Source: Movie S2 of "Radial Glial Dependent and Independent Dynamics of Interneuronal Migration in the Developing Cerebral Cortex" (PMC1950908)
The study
The authors film migrating interneurons together with radial glia in the embryonic mouse cerebral cortex, to ask what influence, if any, the radial glial scaffold has on how interneurons move and settle.

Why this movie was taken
It is one of the close-up examples from the superficial (marginal zone) part of the cortex, where radial glial endfeet lie. Embryonic day 16 Dlx5/6-cre-IRES-EGFP mouse cortex was electroporated with BLBP promoter-DsRed2, cut into 200 µm coronal slices and kept alive in culture. Green (EGFP) marks interneurons that come from the ganglionic eminence; red (DsRed2) marks radial glia, only some of which are labelled. Single panel, confocal, 20× objective. A yellow arrowhead marks the interneuron to follow. Total time 9.1 h in 42 frames, so about 13 min per frame if evenly spaced (our calculation). No clock or scale bar is visible in the frames supplied; the orientation of the view is not labelled.

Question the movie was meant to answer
How do a migrating interneuron and nearby radial glial endfeet behave over time, and does the interneuron's path differ before and after any encounter with them?

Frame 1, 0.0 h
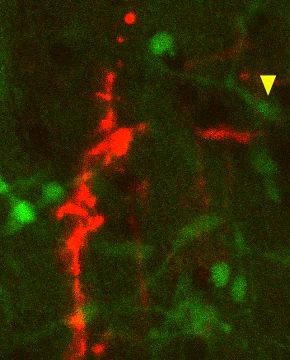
In the embryonic cortex, radial glia stretch a long basal process to the pia, where it branches and ends in endfeet that form the cortex's outer boundary. GABAergic interneurons born in the ganglionic eminence enter this territory largely tangentially, many through the marginal zone. In other work, such cells extend a branched leading process that samples the surroundings, then pull nucleus and soma forward in jumps. The experiment asks whether glial endfeet merely stand in their way or influence their route, by contact or local signals.

At the start, one strongly DsRed2-labelled radial process crosses the tissue, studded with swellings and short side branches, the kind of surface that could touch passing cells. A separate flattened DsRed2 profile has faint strands leading away from it, so it is probably an endfoot or terminal branch. The tracked interneuron lies close to this profile, its dim soma drawn out into a thin process, a polarised shape that suits migration, though one frame cannot show its direction. Other EGFP interneurons, rounded or elongated, point various ways, with no common alignment to the glia. Since only some radial glia carry DsRed2, apparently empty spaces probably contain unlabelled processes, and overlap alone would not prove contact.

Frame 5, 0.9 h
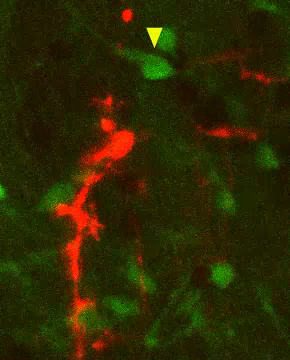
The tracked interneuron is migrating by saltatory nucleokinesis, which settles the direction the first frame left open. Its long leading process already reached toward the distal end of the strongly labelled radial glial process. The soma then follows, with a small shift by 0.2 h, a jump by 0.4 h, a near pause to 0.7 h and another jump by 0.9 h, covering three to four soma lengths. Because the tip advances less, the process shortens. Probably the tip holds while cytoskeletal pulling and actomyosin contraction at the rear bring the nucleus forward. The cell leaves the flattened DsRed2 profile without tracing it and draws alongside a rounded EGFP cell that stays put.

A second interneuron has already laid a leading process across the glial shaft: its EGFP strand continues behind or along the large swelling to the far side by 0.4 h, and its soma then comes up beside a side branch. The glia also reshapes its branches, while its thin distal segment fades, through retraction or a focus shift. True contact remains unproven.

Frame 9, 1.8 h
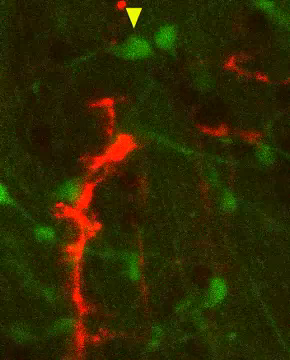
The tracked interneuron moves from advancing to pausing and steering. Its soma covers about one soma length, mostly by 1.3 h, then barely advances to 1.8 h and looks more compact. Its leading process, which had pointed straight outward ahead of the soma, is by 1.6 h a thin process angled back toward the level of the glia's distal branches, though a clear gap remains. Whether one process swung round or a new branch replaced it cannot be told; in other work, interneurons often steer by selecting among branches before the nucleus follows. A small DsRed2 fleck lies at the cell's front through the slowdown, possibly an endfoot fragment, but contact is unproven.

The radial glia's distal segment is again a continuous stalk with a crosswise tip, so its earlier fading was not lasting loss. Its large swelling also grows a short point, beside which another interneuron's faint EGFP process becomes visible. The interneuron beside the glial shaft stays there.

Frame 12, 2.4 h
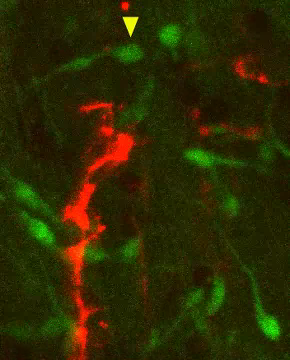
The tracked interneuron is preparing for another nuclear advance while its leading process begins a turn. Its soma creeps forward by less than half its length, while the process thickens at 2.0 h and extends by 2.2 h, forming a distinct swelling by 2.4 h. In other work, the centrosome moves into such a swelling (PMC7642122) before the nucleus follows; that is probably happening here, though organelles are unlabelled. Beyond the swelling the process reaches a corner, and by 2.4 h a faint far end runs back alongside the glia's distal branches, across a clear gap. It also passes the small DsRed2 fleck, so nearness to that has not stopped outgrowth.

The cell earlier beside the shaft probably follows its own process past the glia: it leaves its place by 2.0 h as a soma-sized EGFP body overlaps the large swelling, and that body emerges on the distal side by 2.4 h. A brighter interneuron nearby moves away behind a leading process pointing away. At the shaft, a bright soma reaches the position of the small EGFP body beside the shaft, which looks like its leading-process swelling, and a second follows alongside. Meanwhile the glia shortens a side branch.

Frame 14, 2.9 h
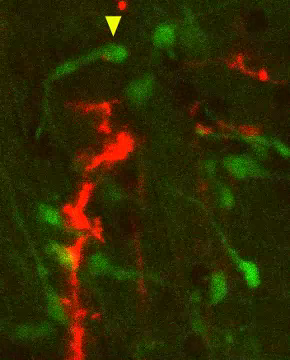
The tracked interneuron is now committing to its turn. The part of its leading process beyond the corner strengthens and lengthens back alongside the glia's distal branches, across a clear gap, with a distinct, slightly forked tip by 2.9 h. The soma advances only about half its length, while the swelling moves on and the link between them thickens, so the nucleus probably has yet to make its main jump. The soma's front now overlaps the small DsRed2 fleck, without clear arrest or retraction.

A distant interneuron shows that jump: its soma barely moves until 2.7 h, then slides about two soma lengths up its shortening process by 2.9 h.

At the glial shaft, two interneurons close in, and one soma overlaps DsRed2 by 2.9 h. The EGFP body beyond the shaft, now with a process pointing away, may be its leading part, implying crossing, or a separate cell. The body that emerged past the large swelling moves on distally, and the brighter interneuron nearby keeps moving away.

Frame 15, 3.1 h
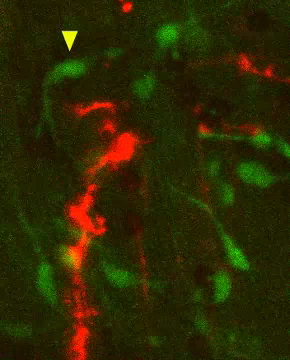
The tracked interneuron now makes the nuclear jump its swelling foreshadowed. After creeping for more than an hour, its soma moves nearly two soma lengths within one interval, into the place the swelling occupied, while the far tip of the leading process scarcely advances. The tip probably holds while the nucleus is pulled and pushed forward. The soma is now at the bend, so the turn chosen by the process is about to become the cell's path. Near its end the process appears to fork, perhaps sampling two directions. A faint EGFP remnant, probably the trailing process, remains behind, as does the small DsRed2 fleck, which therefore did not hold the cell.

At the glial shaft, one soma still overlaps DsRed2 while the body beyond moves away as a distinct soma, favouring a separate cell over its leading part. The other approaching soma largely disappears, by moving behind the glia or leaving focus. A farther interneuron aligns its process with a DsRed2 profile, a swelling now beside it; contact remains unproven.

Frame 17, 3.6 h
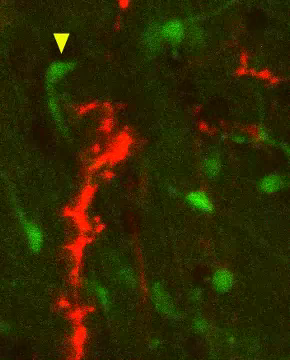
The tracked interneuron is turning its whole body, as its nucleus follows the leading process round the bend. The soma advances less than a length over the two intervals and folds at the corner by 3.6 h, with a short trailing tip still pointing back along its old path. The forked end resolves to a single process by 3.3 h, from which a very faint strand points toward the base of the large glial swelling; the shaft then thickens, probably a swelling preparing the next jump. The gap narrows without clear contact, so a glial cue remains a guess.

The glia reshapes too, its crosswise branch and large swelling becoming more visibly linked.

Another interneuron shows the full cycle: a swelling forms by 3.3 h, and its soma occupies that site by 3.6 h, toward the glia. The soma that overlapped the shaft probably crosses it, because an elongated soma appears directly on the other side by 3.3 h; a fainter one follows by 3.6 h, probably its lost companion. The glial shaft therefore does not stop every interneuron it meets. The process aligned with a separate DsRed2 profile loses its far end while a faint branch appears at an angle, perhaps redirection.

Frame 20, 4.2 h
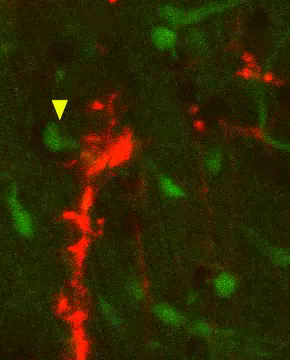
The tracked interneuron completes its turn with a nuclear jump, then slows and reaches the radial glia. By 3.8 h its soma has left the corner and filled the thickened process while the tip hardly advances, supporting the swelling read earlier. By 4.0 h the soma is compact and moving little, and a thin leading process already runs to the base of the large glial swelling, where mixed EGFP and DsRed2 signal makes contact plausible, though overlap in depth could look the same. By 4.2 h the process points sideways toward the glia, with EGFP still overlapping the swelling. A small EGFP remnant stays on the old path.

The glia remodels at the same time: its crosswise branch shortens and breaks up, while fine branches appear beside the swelling on the interneuron's side. Adhesion or local signalling may slow the cell, but an ordinary pause between jumps could too.

Across the swelling, another interneuron jumps toward it by 4.0 h. The angled branch beside the separate DsRed2 profile strengthens and lengthens, supporting redirection.

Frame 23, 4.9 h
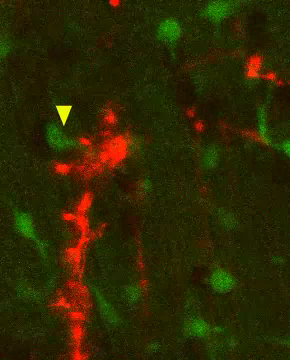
The tracked interneuron holds its ground at the radial glia: its soma barely moves for about 40 minutes while its short leading process stays turned toward the glia, broadening by 4.4 h. By 4.7 h its tip abuts a small DsRed2 branch and stays there, so contact is more plausible than a chance overlap, though depth is still unresolved. The remnant on its old path is gone by 4.9 h, probably withdrawn.

The glia meanwhile extends a branch beneath the soma, ending in a bulb by 4.9 h. Such mutual remodelling would fit exploratory adhesion or signalling, but independent glial motility could look the same.

Across the large swelling, the second interneuron reaches its edge by 4.7 h, then fades, probably passing behind it or out of focus, leaving a small trailing remnant. Beside the glial shaft, another interneuron shortens its outward process and grows one from the opposite end toward the shaft, an apparent polarity reversal before its nucleus moves.

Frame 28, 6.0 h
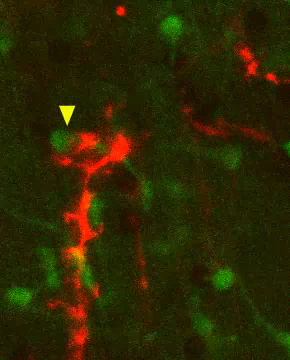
The tracked interneuron remains parked at the radial glia while its leading process pushes on past it. Its soma shifts by less than half a length in over an hour and rounds up. The DsRed2 branch at its tip elongates, then thickens into a bulb by 5.8 h. By 6.0 h EGFP forms an apparently continuous strand from the soma, past that branch and along the large swelling, to a growing EGFP swelling on the far side, about four soma lengths away. This is probably its leading process threaded through the glial branches, though another cell's trailing process could join in projection. Sustained apposition fits adhesion or signalling, but does not prove that the glia arrests the cell.

The second interneuron lingers as a faint soma at the swelling's far edge until about 5.5 h, then appears on its distal side from 5.8 h, so it probably crosses.

Two interneurons converge on the shaft. One, from the side where somas emerged earlier, lays a process onto DsRed2 from 5.3 h, and its soma is drawn onto the shaft by 6.0 h. The reversed cell opposite follows its new process toward the shaft, supporting its polarity reversal. An EGFP body farther along could be another cell. The angled branch beside the separate DsRed2 profile withdraws by about 5.5 h, so it was probably a probe.

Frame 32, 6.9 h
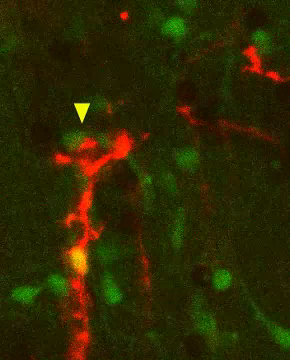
The tracked interneuron resumes a slow advance after its long pause, moving over the glial surface rather than away from it. Its soma presses against the bulb-shaped DsRed2 branch by 6.4 h, with mixed signal at 6.7 h, then stretches across it by 6.9 h, having gained less than a soma length. The EGFP strand beyond the branch still runs along the large swelling to the far side, so its nucleus is probably following the process threaded there earlier. Adhesion could give it traction here, making the glia a temporary foothold rather than a barrier, though overlap in depth remains possible.

At the shaft, the interneuron that came from across it sits on DsRed2 by 6.2 h and stays, while the reversed cell halts just beside it. The body farther along behaves as a separate cell: it travels past a side branch in the opposite direction, away from the glia's distal end, and then separates from the shaft. The faint soma that crossed the large swelling keeps moving distally. On the swelling's far side, one interneuron moves steadily toward the glia, while another bends by 6.4 h and heads parallel to the shaft. Nearby glia therefore does not impose one direction or a uniform stop.

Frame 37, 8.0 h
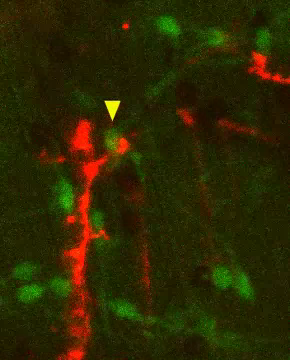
The tracked interneuron completes its crossing of the bulb-shaped glial branch and lodges beside the large swelling. Its soma spreads along the branch until 7.3 h, slips into the space between branch and swelling by 7.5 h, then stays compact to 8.0 h. The EGFP strand that joined it to the far side breaks by 7.5 h and its far part is drawn up to the swelling by 8.0 h, so the cell is probably withdrawing that process rather than following it through; a neighbour arriving at the swelling's far edge makes this less certain. The bulb behind it more than doubles in area and lengthens outward while the swelling falls below half its 6.9 h area, so the glia remodels around the cell; whether contact drives this is uncertain.

At the shaft, the interneuron sitting on DsRed2 now turns along the glia. A thin EGFP process runs outward beside the shaft by 7.5 h, then the soma leaves the DsRed2 overlap and advances toward the distal end by 8.0 h. This strongly suggests guidance along the fibre. The reversed cell stays just beside the shaft, another stays put near a side branch, and a neighbour extends a process away, so responses still differ between cells.

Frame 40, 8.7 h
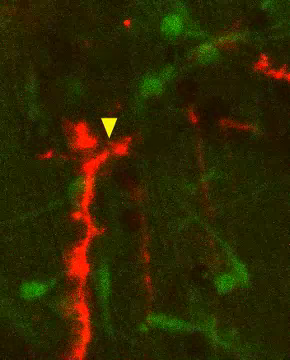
The tracked interneuron gives up its brief niche and turns back beneath the glia. By 8.2 h its soma has left the space beside the large swelling, and mixed signal lies on the remnant of that swelling and the inner, shaft-facing side of its branch, where it remains at 8.4 h. A thin EGFP process then runs from about this place across the shaft to the side the cell first came from. By 8.7 h the mixed signal is gone and an EGFP soma sits on that process against the far side of the shaft, nearly two soma lengths away, an ordinary jump for this cell. It is probably the tracked interneuron, although its passage behind the DsRed2 signal is hidden. Entry followed by turning back fits local probing of the glia better than permanent arrest.

At the shaft, the interneuron that had stayed by the side branch now moves inward. It passes the branch at 8.4 h and by 8.7 h is a slender soma parallel to the shaft, its process leading. The outward-moving cell goes on toward the distal end until 8.2 h, then fades; faint EGFP farther out by 8.7 h is probably that cell. One fibre thus seems to support travel both ways. Farther out, another interneuron's soma jumps toward the glia by 8.4 h, then pauses short of it.

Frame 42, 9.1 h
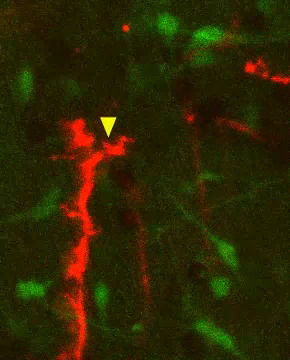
The tracked interneuron has probably left the glia by the side it came from. The soma that appeared against the shaft just below the branches holds there to 8.9 h behind a process pointing away, then slides off along it by 9.1 h. The only other clear candidate, the cell lost while moving outward at 8.2 h, is better matched by a soma that sharpens well beyond the shaft by 8.9 h. Even so, the arrowhead stays at the distal branches, where no EGFP soma is visible, so the identity is not certain. As the soma leaves, the glia spreads a rounded side bulb into a fine branched twig on that side, probably through actin-driven protrusion.

The inward-moving interneuron shortens into a compact soma by 8.9 h and then pauses, its process still leading. Beyond the distal branches, the soma that probably paused short of the glia moves away by 8.9 h, then jumps about two lengths to a separate DsRed2 profile.

Overall, the tracked cell's long jumps gave way, after apparent contact, to pausing, slow crossing and probably turning back. This fits local contact guidance, but one partly labelled scaffold cannot establish cause.

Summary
Interneurons move in steps: a leading process explores and chooses direction, then the nucleus follows. From 0 to 0.9 h the tracked interneuron advanced by repeated soma jumps across open tissue. It slowed, formed a leading-process swelling by 2.4 h, and by then had begun to bend its process back beside the radial glia's distal branches. The soma jumped into the swelling's position at 3.1 h and rounded the bend by 3.8 h.

From 4.0 h its process reached the glia, and the soma stayed almost still from 4.2 to about 6.0 h while an EGFP strand, probably its leading process, extended through the branches to the far side. The soma crept over a glial branch (6.4 to 6.9 h) and entered the space beside the large swelling (7.5 to 8.0 h) as that strand broke and shortened. It then passed beneath the swelling's branch (8.2 to 8.4 h) and probably re-emerged across the shaft at 8.7 h, leaving by 9.1 h toward the side it came from.

The radial glia kept its shaft but continually remodelled its branches. The large swelling shrank while the bulb on the tracked cell's side grew. Other interneurons crossed the glia, paused, reversed or travelled along the shaft in both directions.

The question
The movie answers partly. The tracked interneuron behaved differently before and after apparent contact: it made long jumps along a clear path (0 to 0.9 h, 2.9 to 3.8 h), then paused, crossed slowly and turned back among the glial branches (4.0 to 8.7 h). However, its sharp turn began by 2.4 h, across a visible gap, so labelled contact did not obviously trigger it; unlabelled glia or a diffusible cue could have. Nor did all cells respond alike: others probably crossed the swelling (2.0 to 2.4 h) and the shaft (3.1 to 3.6 h) with little delay. Depth is unresolved, and its exit rests on matching a soma to a process across the shaft while the arrowhead stays at the branches. One cell cannot establish cause. In other work, disturbing endfeet through radial glial myosins changed interneuron number and organisation in the marginal zone (PMC9974137), so an endfoot influence is plausible.

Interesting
1. The large glial swelling lost more than half its area between about 4.9 and 8.0 h, while a bulb nearly tripled where the interneuron had lingered, mostly from 7.5 to 8.2 h. Interneuron contact might redistribute endfoot material or stimulate protrusion. Confidence is low, because the glia also remodelled before contact and focus may contribute. Compare branch dynamics with and without nearby interneurons, using membrane and actin reporters in three dimensions, then ablate interneurons.

2. An interneuron that had probably crossed the shaft by 3.3 h turned back, was drawn onto it by 6.2 h and later moved outward along it (7.5 to 8.2 h), while another travelled the opposite way (8.2 to 8.7 h). The fibre may supply adhesion without fixed polarity. Confidence is moderate for the movements, low for adhesion. Disrupt candidate adhesion molecules, such as connexins or N-cadherin, separately in each cell type.

3. One interneuron soma near the tracked cell's early path stayed rounded and moved only about one soma diameter from 0 to 9.1 h, if it is the same cell. It may have settled or be unhealthy. Confidence is moderate for its persistence, low for why. Track it longer with viability and maturation markers.

